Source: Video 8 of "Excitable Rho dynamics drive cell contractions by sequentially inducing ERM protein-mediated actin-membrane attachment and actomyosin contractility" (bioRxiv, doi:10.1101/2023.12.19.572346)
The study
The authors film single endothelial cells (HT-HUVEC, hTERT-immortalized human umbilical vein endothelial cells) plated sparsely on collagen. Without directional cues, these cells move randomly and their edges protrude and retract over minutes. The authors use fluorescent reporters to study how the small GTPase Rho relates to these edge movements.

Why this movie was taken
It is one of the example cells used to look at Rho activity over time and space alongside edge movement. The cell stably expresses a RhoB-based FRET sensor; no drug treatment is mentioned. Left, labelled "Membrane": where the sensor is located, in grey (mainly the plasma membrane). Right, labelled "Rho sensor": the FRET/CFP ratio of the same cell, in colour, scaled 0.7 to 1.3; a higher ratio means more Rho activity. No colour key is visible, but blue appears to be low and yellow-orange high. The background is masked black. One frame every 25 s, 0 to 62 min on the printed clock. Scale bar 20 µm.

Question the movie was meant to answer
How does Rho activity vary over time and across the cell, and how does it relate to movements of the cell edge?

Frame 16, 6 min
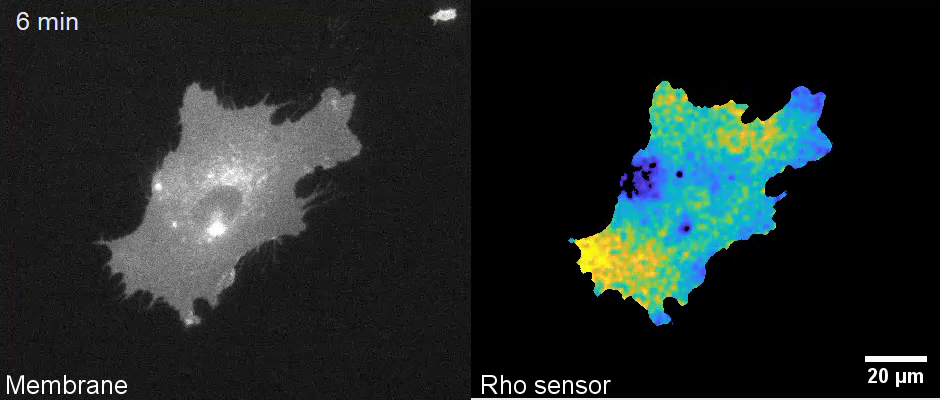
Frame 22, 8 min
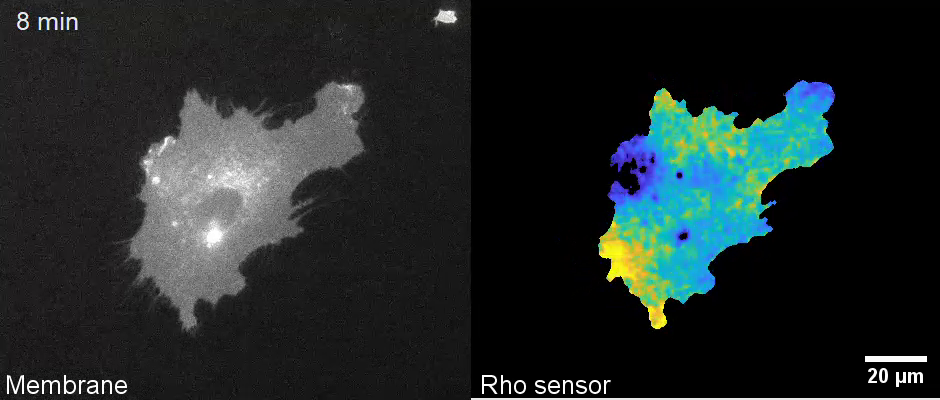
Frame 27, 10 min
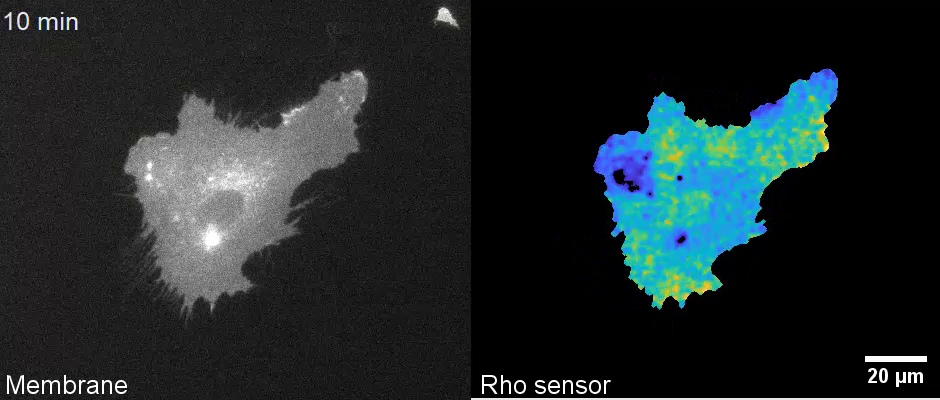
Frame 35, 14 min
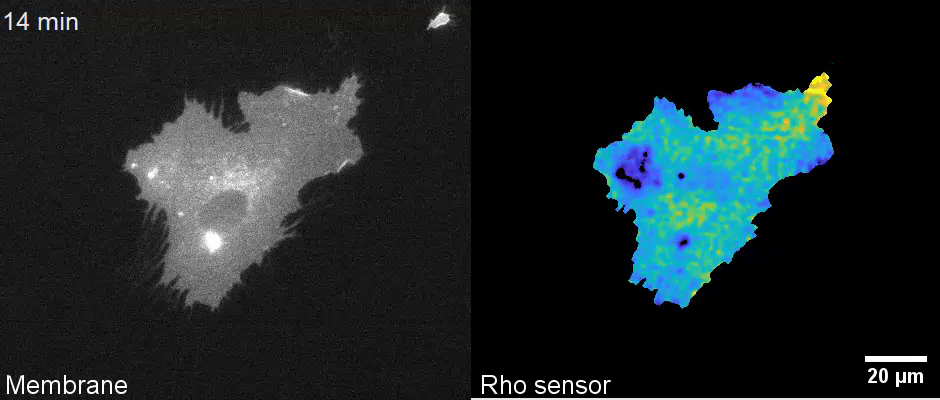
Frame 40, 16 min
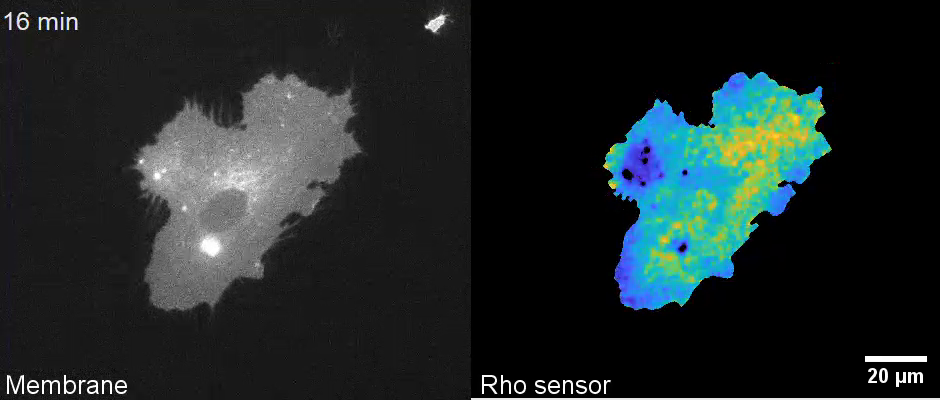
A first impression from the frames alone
The puncta-side edge protrudes again and again, at intervals of very roughly a quarter of an hour. The frames show separate spreading or ruffling episodes on this flank at about 7-10, 23-26, 37-40 and 53-56 min, with stalling or withdrawal between them. The notes treat each as a separate event. Known: protrusion-retraction cycles are common in spread cells. Inference: the spacing suggests a slow local recovery time, possibly linked to the vesicle cluster that stays at this flank, and it could be a sector-specific oscillator. Four episodes in one cell are too few to establish a period.

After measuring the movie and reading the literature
One cell flank protrudes every sixteen minutes
One side of one endothelial cell pushed out four times in an hour, 13 to 18 minutes apart and out of step with local Rho signal, but none of four other cells showed such regular timing, and the paper already presents this cell as its example of repeated Rho-linked cycles.

Two limits come first. The regular timing was seen in one cell of five: none of four independent cells passed the same test. And its cause could not be tested, because nothing here perturbs Rho, myosin or the vesicles.

Within this cell the observation is real. I outlined the cell and measured net edge advance in a sector following the low-ratio vesicle cluster. That edge pushed out four times, peaking at 8.3, 25.0, 38.3 and 56.7 min, and withdrew between episodes (frames). The three intervals are 16.7, 13.3 and 18.3 min. The autocorrelation reaches 0.60 at 16.2 min, with a family-wise p of 0.0025 over twelve sectors carried along with the cluster. The Rho-ratio proxy peaks between protrusions, but it is opposed to edge velocity in 12 of 12 sectors, so this is the cell's general behaviour.

Is the rhythm special to the puncta side? The evidence is mixed. In favour, only 1 of 11 other co-moving sectors and 2 of 10 non-flank fixed sectors recur significantly, and the last event occurs where the cluster has moved. Against, a window at 80 degrees, away from the cluster, is equally regular at 17.5 min. The second event was not born at the flank: protrusion peaks at the lower left at about 15.5 min and near the cluster at about 25 min, and frames show it moving up the edge. The cluster's distance from the edge rises and falls with the edge. Three intervals cannot separate an oscillator from an edge that needs time to recover, or from chance.

The simplest account is repeated protrusion-retraction cycles with Rho high in retraction. A refractory time explaining the spacing is an inference.

The source already uses this cell this way. The legend calls the movie oscillatory Rho activity characteristic of repeated protrusion-retraction cycles, and Fig 3i maps its whole edge. A band that I take to be this flank carries four protrusion and four low-Rho patches, although the arrow marks another region. Figs 1, 2, 4 and Supplementary Fig 2 add no interval or vesicle analysis. The published version repeats the claim (PMC11378911), and cycles of about 10-12 min with near-regular excitable firing are described in PMC3914813.

What remains new is narrow: intervals of 13-18 min on one flank of one cell, and an untested association with vesicles. Many cells, with and without peripheral clusters, filmed for hours, would decide it.

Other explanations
(1) The near-equal spacing is chance among irregular events: about 30%, and compatible with ordinary cycles. For: three intervals only, flank picked by eye, 0 of 4 other cells regular. Against: shuffle and AR(1) tests, family-wise p 0.0025 within the cell.
(2) A flank-specific recovery clock linked to the vesicle cluster: about 7%, raised from my first estimate. For: following the cluster gives the highest autocorrelation of 12 co-moving sectors, only 1 of 11 others is significant, and event 4 occurs where the cluster has moved. Against: event 2 travels in from elsewhere; an 80-degree window away from the cluster is equally regular; cluster-to-edge distance rises and falls with the edge, 2-11 um; no cell without the cluster is a proper control.
(3) Drift, segmentation or decoding artefact: about 1%. Against: events are visible by eye and in the authors' own map; drift not independently measured.
(4) Dark puncta entering the rim distort the ratio rhythm: about 15%, partial; excluding black pixels kept the timing and the edge rhythm does not use the ratio.

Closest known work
Nearest: PMC11378911 (passages opened), the published version: same Fig 3I and movie S9, pulsatile Rho and edge retraction called consistent with an excitable network. Left as new: only the measured intervals (13-18 min) on this one flank and their unproven association with vesicles.
PMC3914813 (passages opened): excitable model of transient lamellipodia; whole-lamellipodium cycles of about 10-12 min in epithelial cells (about 18 min in its reduced-myosin simulation), lateral waves cited, and near-regular firing when noise is large relative to threshold. Different cells, no Rho imaging.
PMC7380942 (passages opened): RhoA/Rac1 oscillation and wave model with FRET; polarized cells.
PMC8942371, PMC10724141 (search listing only): Rho/Rac order in protrusion-retraction cycles.
One search for vesicle clusters marking recurrent protrusion sites listed macropinocytosis papers; none matched on its abstract, which is not proof of absence.

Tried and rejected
My first draft said other parts of this edge cycle similarly. A sharper test supports that only weakly: 2 of 10 non-flank fixed sectors and 1 of 11 co-moving sectors are significant, so the statement is withdrawn and the vesicle rival raised. Fixed versus cluster-following sectors compared; rim proxies of 12 and 6 pixels agree in timing. Rho antiphase as a flank-specific sign rejected, since 12 of 12 sectors show it. Video 1 rejected as a replicate. Video 2 needed an adjusted panel split after a failed run. Debris rejected as a drift reference. A general HUVEC rhythm rejected: 0 of 4 other cells.

